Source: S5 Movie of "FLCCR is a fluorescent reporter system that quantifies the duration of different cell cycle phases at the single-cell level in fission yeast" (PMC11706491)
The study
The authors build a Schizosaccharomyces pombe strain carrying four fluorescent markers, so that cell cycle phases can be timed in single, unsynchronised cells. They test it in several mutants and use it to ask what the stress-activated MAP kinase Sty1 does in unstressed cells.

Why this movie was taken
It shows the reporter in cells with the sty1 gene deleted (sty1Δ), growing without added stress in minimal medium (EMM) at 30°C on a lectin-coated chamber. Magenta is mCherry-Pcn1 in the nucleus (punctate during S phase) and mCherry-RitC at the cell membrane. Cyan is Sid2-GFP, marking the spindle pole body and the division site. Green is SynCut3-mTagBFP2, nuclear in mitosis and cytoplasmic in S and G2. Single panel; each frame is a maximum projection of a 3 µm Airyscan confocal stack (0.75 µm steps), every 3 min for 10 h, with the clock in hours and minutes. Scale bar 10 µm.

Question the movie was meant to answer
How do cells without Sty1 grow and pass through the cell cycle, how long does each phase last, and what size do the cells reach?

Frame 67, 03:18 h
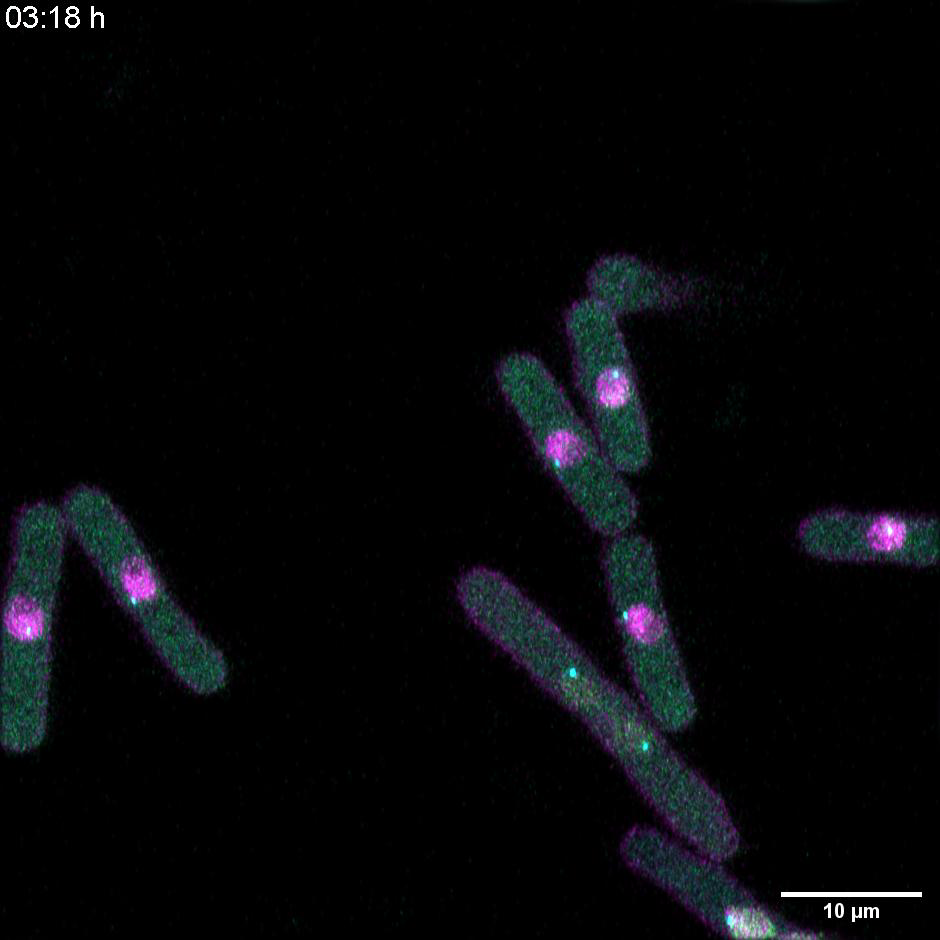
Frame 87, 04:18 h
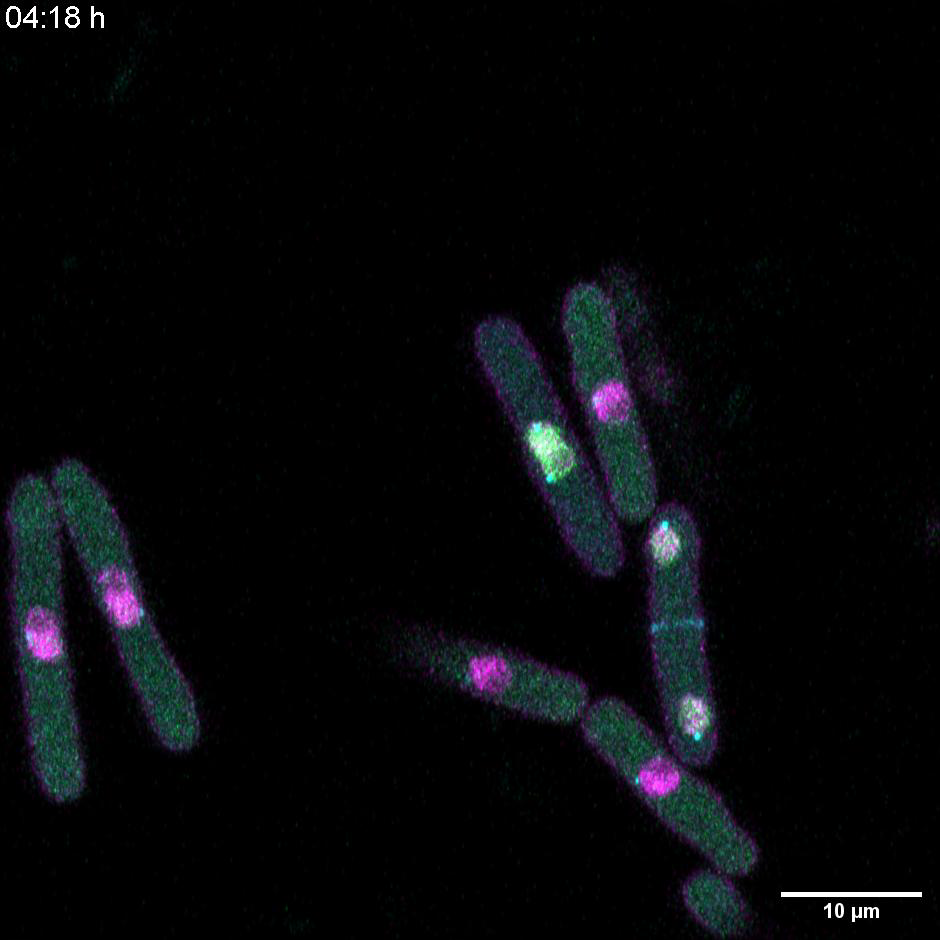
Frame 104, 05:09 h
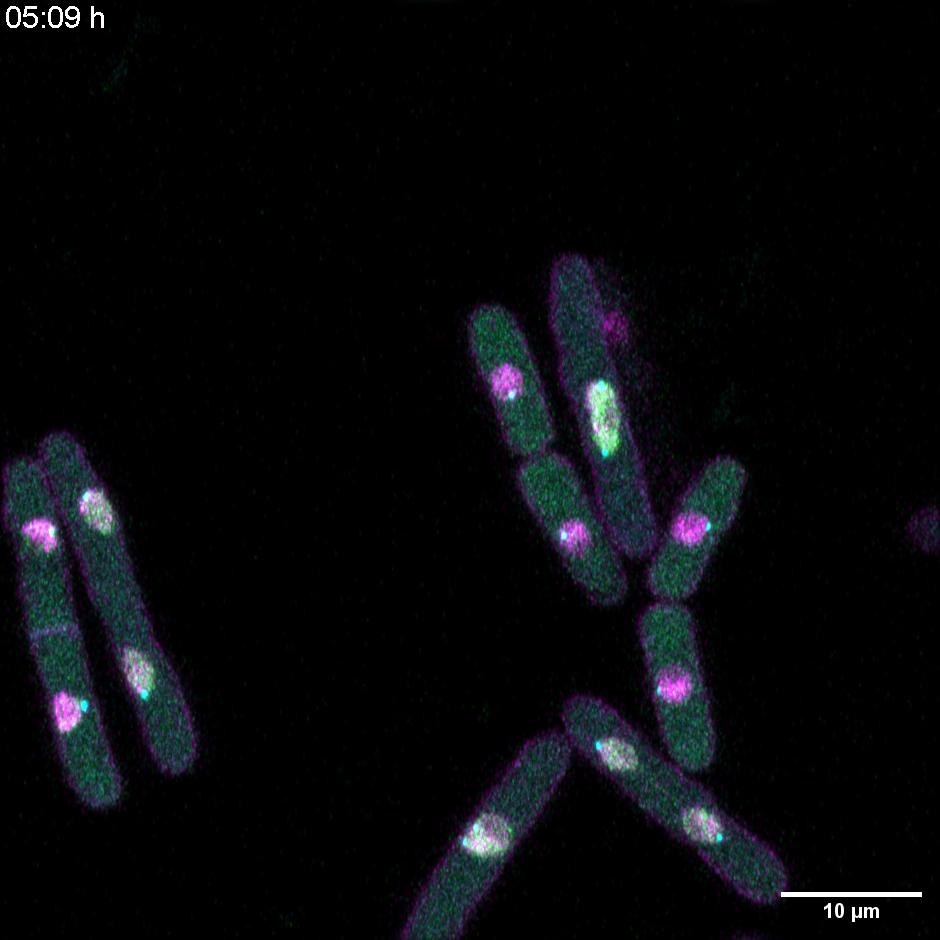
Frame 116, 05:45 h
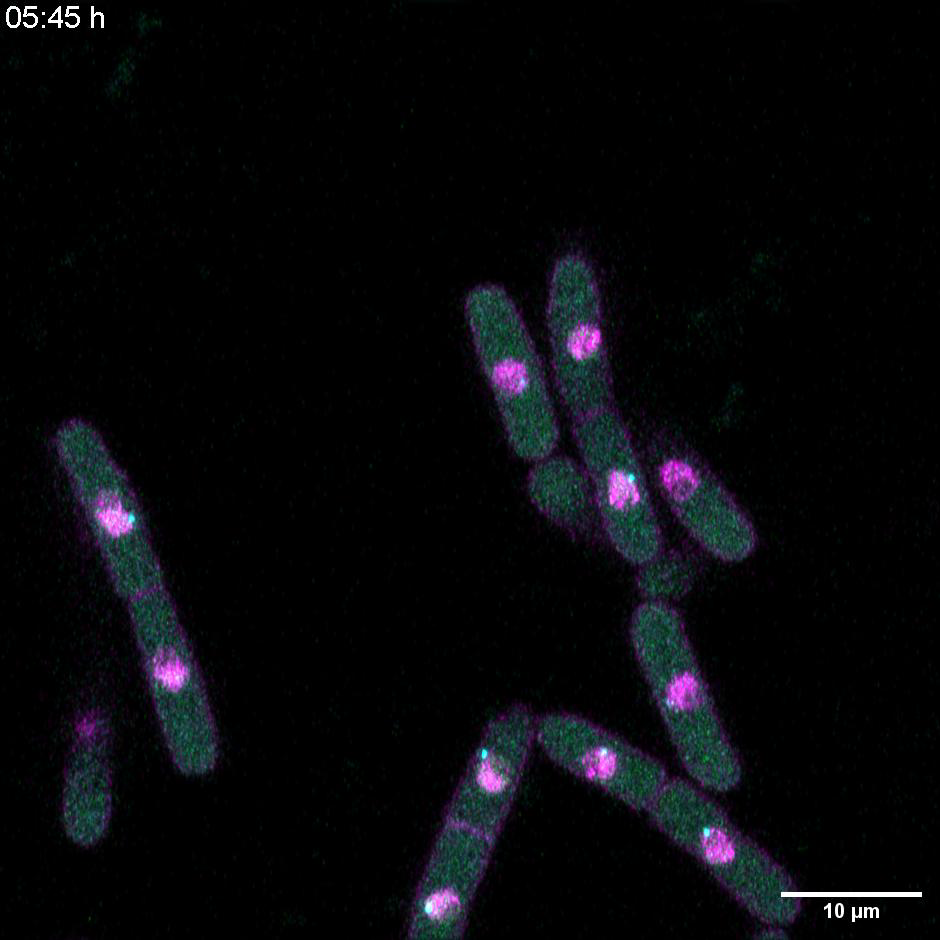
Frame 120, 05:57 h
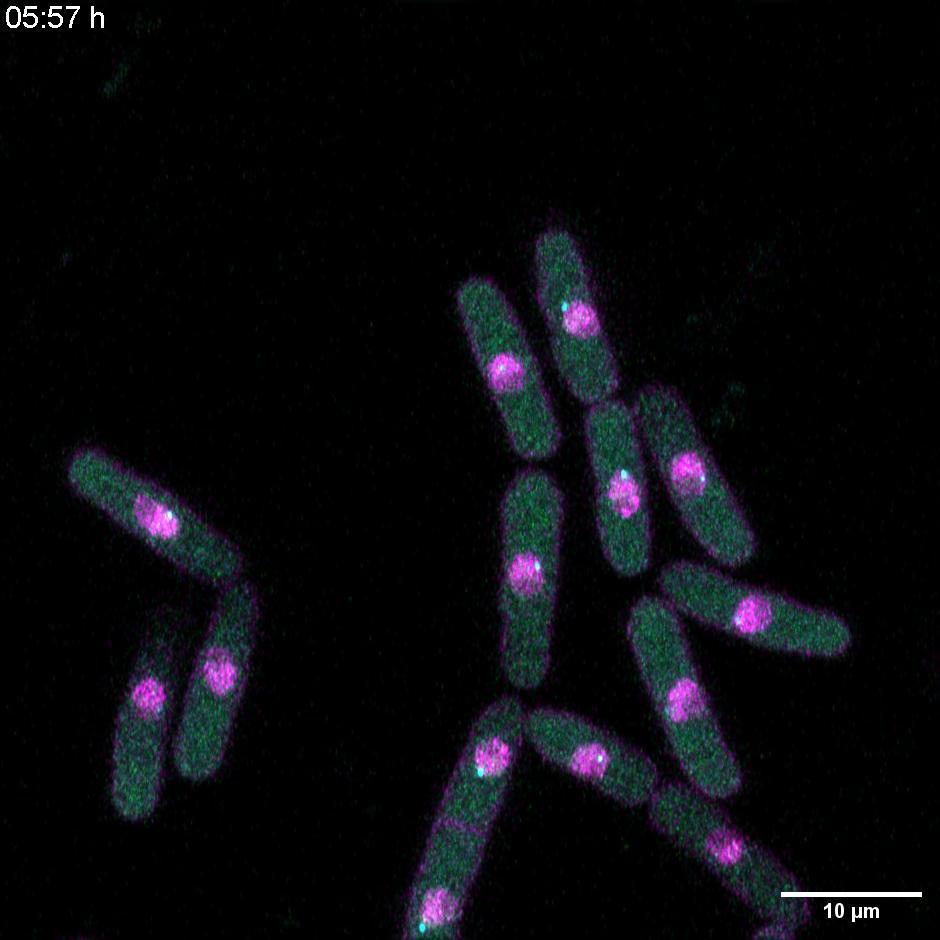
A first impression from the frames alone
Pcn1 loss starts at a similar point early in mitosis and ends near mitotic exit, which suggests a leak at the pole-body site rather than random tearing. Frames: the loss follows nuclear SynCut3 by roughly 6-12 min in each case (03:00 to 03:06, 04:33 to 04:45, 07:51 to about 07:57, about 08:12 to 08:18). In the lower cell the nucleus is still rounded with pole bodies only a short distance apart, so extreme stretching has not yet happened. Refilling comes around nuclear separation or septation. Established: pole bodies insert into the envelope at mitotic entry and leave it later, and these openings need sealing. Inference: a faulty seal at pole-body insertion would explain both start and end. This competes with the stretch explanation in the notes; a Cdk1-dependent change in Pcn1 transport is a third option.

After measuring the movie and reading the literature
Nuclear protein spills out as some cells divide
In 4 of about 53 divisions of fission yeast cells lacking the stress kinase Sty1, a nuclear protein spread into the whole cell early in division and returned to the nucleus as division ended, as if the nucleus briefly leaked.

What could not be tested comes first. No movie here marks the nuclear envelope or the pole-body insertion site, so where Pcn1 escapes is unknown. Cell size was not matched between strains, and cdc25-22, the natural size control, could not be scored.

Fission yeast normally divides its nucleus without opening it, so a soluble nuclear protein such as PCNA (Pcn1) should stay inside. In 4 of about 53 sty1-delta mitoses it does not: Pcn1 spreads into the cytoplasm early in mitosis and returns at the end. In cell 1 the nuclear-to-cytoplasmic ratio falls from 4.0 to 1.6 between two frames while the cytoplasm brightens. Cell 3 falls from 4.1 to 1.6 and cell 2 from 4.6 to 2.5; cell 4 falls from 3.9 to 2.3 and stays there about 21 minutes. Total mCherry is roughly kept in cells 3 and 4; it is noisier in cells 1 and 2. SynCut3 still marks the same nuclei. Defocus and bleaching do not fit.

The timing claim holds in 3 of 4. Cells 1, 3 and 4 lose Pcn1 with pole bodies about 1.7-3 um apart and a nucleus not yet elongated. Cell 2 lost most of its Pcn1 6-9 minutes after the poles parted, as its nucleus lengthened. All refill when the daughter nuclei span about 13-16 um, near septum formation.

A screen for SynCut3-positive nuclei with low Pcn1 picked out cells 1, 3 and 4, and nothing convincing in about 137 mitoses of wild type, DMSO and sty1-delta atf1-10D. Long-inhibited sty1-as gave one clear and one probable event in about 42. A link to lost Sty1 activity is plausible but untested, with one field per strain.

A temporary breach of the nuclear barrier is the best reading. The insertion-site idea fits known polar fenestration, but rupture under early spindle force fits about as well, and cell 2 favours it. Further evidence against insertion: in S14 low nuclear Pcn1 was flagged near the clear event's position well before pole separation (identity not verified), and the second S14 cell was dim beforehand. A transport change is less likely given the speed.

Fig 4, S4 Fig and the text passages read do not report the event; Fig 5 and S5 Fig, for sty1-as, were not opened. Leaky envelopes are known in fission yeast, from abstracts mostly; no report tying them to Sty1 was found. The next test is an envelope and insertion-site marker in sty1-delta and size-matched cells, sampled every 30 seconds.

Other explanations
1. Rupture of an over-large or tense envelope under early spindle force, anywhere on the surface (about 30%, close to a tie with the insertion site). For: affected cells are long and cell 2 lost Pcn1 as its nucleus lengthened. Against: 3 of 4 had not elongated; a similarly long sister had only a mild dip.
2. Change in import/export without a hole (about 15%). For: cell 4 holds a steady partial level for about 21 min; Pcn1 leaves more completely than SynCut3. Against: the fall from 4.0 to 1.6 within 3 min in cell 1 needs fast exit, not mere loss of import.
3. Late midzone envelope breakdown (under 5%). Loss precedes any midzone in cells 1, 3 and 4.
4. Focus change, bleaching or display scaling (under 5%). Against: cytoplasmic rise, unchanged neighbours, recovery; WT nuclei leaving focus do not brighten the cytoplasm.
5. Photodamage or reporter load as the trigger: untested. WT movies imaged alike gave 0 of about 96 by the same screen.
6. Leak beginning before mitosis and only revealed by SynCut3: not excluded for the S14 cells; excluded for the four S5 cells, whose ratio was 4 or more until SynCut3 rose.

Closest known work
Nearest opened: PMC5981266 (passages), review of pole-body insertion through a polar fenestration in S. pombe and Brr6 at insertion and extrusion. Same time and proposed place; the passages read report no Pcn1 leak and no Sty1. Left as new: sporadic, reversible mitotic loss of a nuclear protein in sty1-delta and chronically inhibited sty1-as cells.
Abstract or opening only: PMC4735346 (virtual envelope breakdown in fission yeast meiosis; meiotic, not sty1). PMC11253665 (Bqt4 and phosphatidic acid maintain the envelope, rupture in mechanical stress and mitosis; different gene). PMC7264229 (Lem2/Lnp1 loss, leakage of nuclear proteins; different genes). PMC13169360 (Alx1 at a mitotic envelope hole in S. pombe). PMC11148042 (midregion envelope breakdown in anaphase; normal and later).
A search for Sty1 and envelope integrity gave nothing matching.

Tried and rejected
The first blob screen timed out, as did another; looser screens were swamped by cytoplasmic noise patches and anaphase movement. The first cell 1 trace spanned two cells and was replaced. cdc25-22 hits had no valid cytoplasmic baseline and are not counted. The 3.2 threshold was run only on S5 and S14, so cell 2 is left out of the between-movie comparison. Mitosis counts are automatic and approximate. S14 screen hits at f162-175 were measured but not viewed. Cell size was not matched between strains.

